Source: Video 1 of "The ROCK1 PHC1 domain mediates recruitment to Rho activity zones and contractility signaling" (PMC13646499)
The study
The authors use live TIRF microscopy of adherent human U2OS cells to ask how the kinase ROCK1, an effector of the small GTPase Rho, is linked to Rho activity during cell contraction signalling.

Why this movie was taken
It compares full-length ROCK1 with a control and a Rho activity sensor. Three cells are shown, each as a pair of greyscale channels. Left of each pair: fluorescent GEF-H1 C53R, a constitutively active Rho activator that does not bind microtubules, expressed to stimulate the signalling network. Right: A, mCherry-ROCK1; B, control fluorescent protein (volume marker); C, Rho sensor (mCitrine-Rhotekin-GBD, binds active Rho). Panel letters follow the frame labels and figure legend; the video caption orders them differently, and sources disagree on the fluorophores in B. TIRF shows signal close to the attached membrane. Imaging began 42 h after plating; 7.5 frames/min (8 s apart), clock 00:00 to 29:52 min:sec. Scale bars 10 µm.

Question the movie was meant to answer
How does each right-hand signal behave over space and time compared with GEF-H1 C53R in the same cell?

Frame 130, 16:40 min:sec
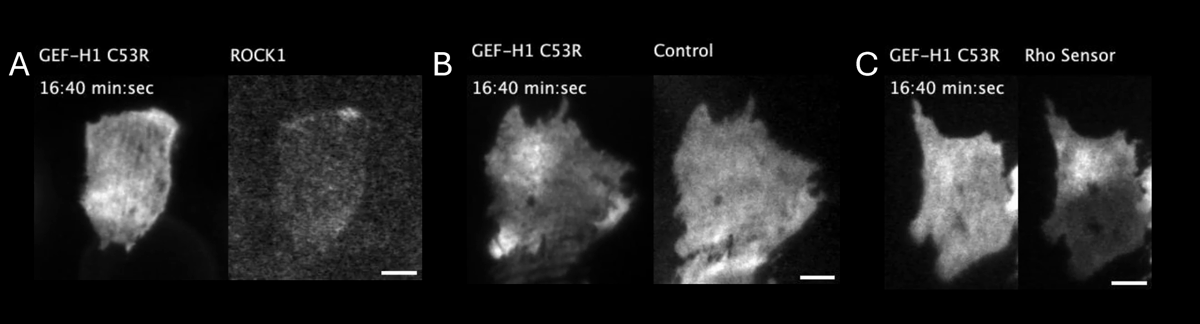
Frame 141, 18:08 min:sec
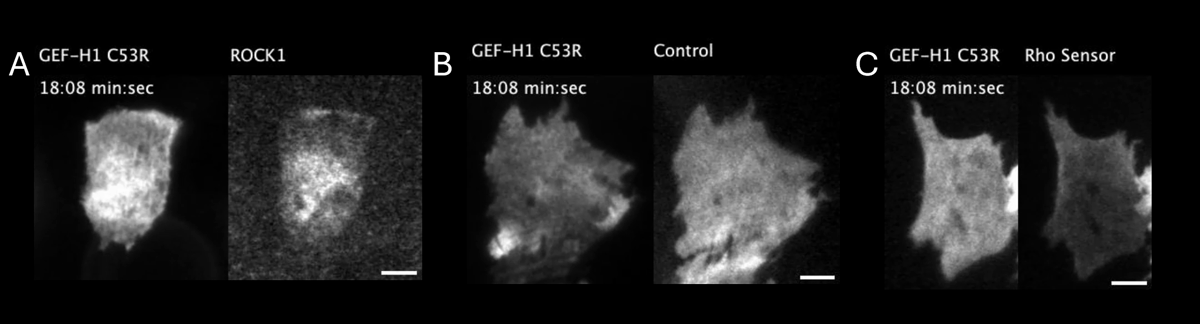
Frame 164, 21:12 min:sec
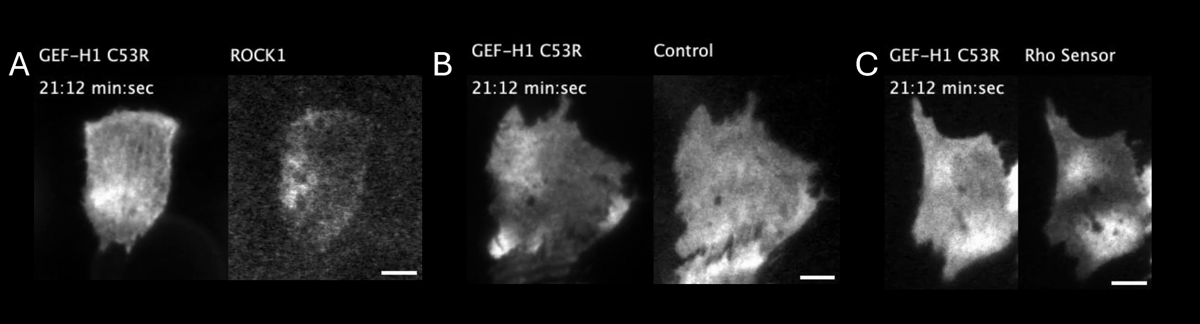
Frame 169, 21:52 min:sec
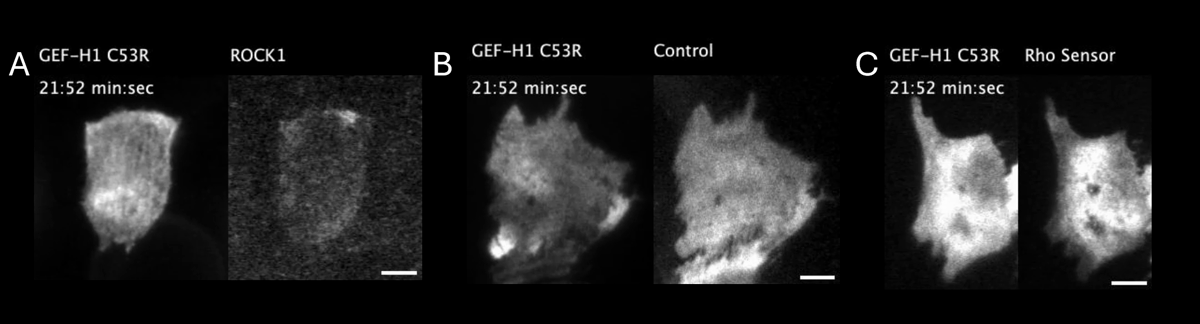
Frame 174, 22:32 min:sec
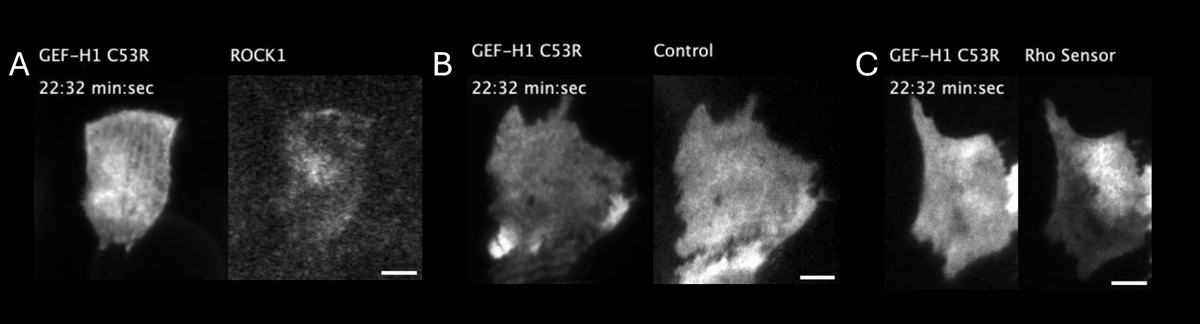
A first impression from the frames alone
Thin strips of low-level Rho activity at the cell edge mark both sites where the next pulse appears. Frames show: while the base is otherwise silent, a narrow sensor strip persists along the concave margin (18:32, 19:28, 20:24), and a second strip appears along the far-end margin (19:28, brighter at 20:24). By 21:12 the two strong domains of the sixth pulse stand just inside these two margins. A weaker version precedes the second pulse: at 07:20 there is faint signal at the concave margin and the neighbour-facing flank, and both regions are active at 08:16. The notes treat these lulls as quiet. Inference: the edge may hold a separate, less inhibited Rho pool that sub-threshold primes the adjacent cortex, so ignition would be predictable rather than random. Counter-evidence: the strip is absent or faint at 23:44-24:32, and the seventh pulse starts a little inside the edge. Edge thickness or membrane folding could also raise the signal.

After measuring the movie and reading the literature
Edge Rho strips are real, but predict little
In one cell whose contraction signal flares every few minutes, thin strips along the edge stay mildly active between flares, but they do not reliably tell where the next flare will start.

The tests a priming claim needs came out against it or cannot be run. Edge signal did not predict ignition; the sensor has no volume marker in this cell; no other movie opened carries the sensor; and no edge was activated.

The strips are real in this cell (1 of 1). Along the concave margin the sensor is nearly twice as bright as the interior (79-82 against 42-45, frames 140-158), and a far-end strip switches on at frame 149 (33 to 56). The concave strip is not special to the sixth lull: it is raised on and off from about frame 88 to 165 while several pulses pass.

Bright edges do not mark ignition. Left-cortex pulses follow a raised edge in 3 of 7 onsets; far-end pulses in 1 of 6, the one the reader chose. Over 14 ignition events, edge signal 24-88 s earlier ranked at chance (p about 0.87; near-edge only, n=7, p=0.36). The same test responds at ignition itself (p=0.016 and 0.006), so it can see edge signal, but a modest effect in so few events is not excluded. In V2B, a persistent RBD-PHC1-ROCK1 rim marks the right margin, yet 3 of 22 GEF-H1 events start within 12 px of it, where 20% of the area lies. That probe also binds membrane, so this is only suggestive.

Are the strips a separate Rho pool? Tracked on the GEF-H1 outline, GEF-H1 changes by 0.05-0.14 per unit of sensor at the left edge and 0.12-0.22 at the far end, against 0.42-0.56 in pulsing cortex. This suggests weak coupling. Against it, a fixed mask gave 0.70-0.85 at the left, probably because the margin itself moved about 7 px, so the result depends on edge handling. The far-end strip carries a small GEF-H1 rise, which fits an early slow phase of the sixth pulse as well as a handover from edge to cortex; one event cannot decide. A thickness effect remains possible; the volume-marker cell V1B shows no median rim, but it is a different cell.

The passages read do not mention these strips, the authors excluded the periphery from pulse analysis, and Fig 1 could not be opened. Edge Rho activity is known in other cells, nearest in PMC11378911. What is left as new is modest: lull strips in a GEF-H1-stimulated cell, and a negative ignition test. A volume marker with the sensor, in many cells, would decide.

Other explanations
(a) General sub-threshold priming by the edge (reader), about 12%. For: far-end strip at pulse 6; left onsets 111, 128 and 162 follow an edge at 1.25-1.29x the lull median. Against: left onsets 27, 65, 89 and 205 follow 0.96-1.10x (so 3 of 7); far end 1 of 6 onsets has a clear lead (1.44; others 0.94-1.11); ranking at chance; V2B 3 of 22. (b) For the far-end strip alone, an early slow phase of the same pulse, about 55% for that strip: it plateaus, then ramps into the pulse and GEF-H1 rises a little with it. Edge-to-cortex handover remains possible; one event cannot separate them. (c) Optical or geometric edge effect, about 25%. For: no volume marker in this cell, edge-handling changes the coupling result, far-end registration is imperfect. Against: same-site changes over time with little GEF-H1 change at the left edge; the volume-marker cell V1B shows no median rim (0.74-0.85 of core), but that is 1 other cell. (d) Retraction-coupled Rho, under 8%: edge velocity correlation 0.28 left, -0.08 far end.

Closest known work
Nearest: PMC11378911 (opened by keyword): edge-proximal Rho in HT-HUVEC is pulsatile, excitable and enriched in retractions; cell geometry can falsely raise apparent edge Rho with some probes. Same: edge Rho activity. Different: FRET, endothelial, tied to edge motion; here the strip sits on a nearly still edge beside GEF-H1 pulses. PMC7380942 (opened by keyword): sustained high RhoA at rear and body beside oscillating zones; different: migrating cells, slower scale. PMC10724141 (opened by keyword): Rho follows Rac at retracting edges, same lab, A431. PMC7710677 (opened by keyword): GEF-H1/Rho/myosin pulse model; erodes peripheral pixels before analysis. PMC4766498 and PMC3818223 (abstract or opening only): RhoA/RhoC at fibroblast edges. Graessl 2017 (PMC5716289) not available. Left as new: strips during lulls in a GEF-H1 C53R-stimulated U2OS cell and the failed ignition test; no such test was found in the searches made.

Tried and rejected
Priming as a general rule: ranking and onset tests came out against it. My first claim that the strips have no GEF-H1 response was narrowed: fixed masks opposed it at the left edge, and GEF-H1-outline tracking showed weak rather than zero coupling, clearest at the far end. Fixed masks are confounded by margin movement; sensor-defined masks move outward when the edge brightens. The far-end sensor-outline run in a check followed the wrong contour (sensor near 8) and is discarded. The rim table in a check is too coarse for local strips (V2B mask contaminated by a neighbour) and is used only for V1B. The right flank was excluded from ranking because of the bright neighbour and frame cut. In the V2B count, 2 of the 22 events were already active at frame 1 and some are small fragments.

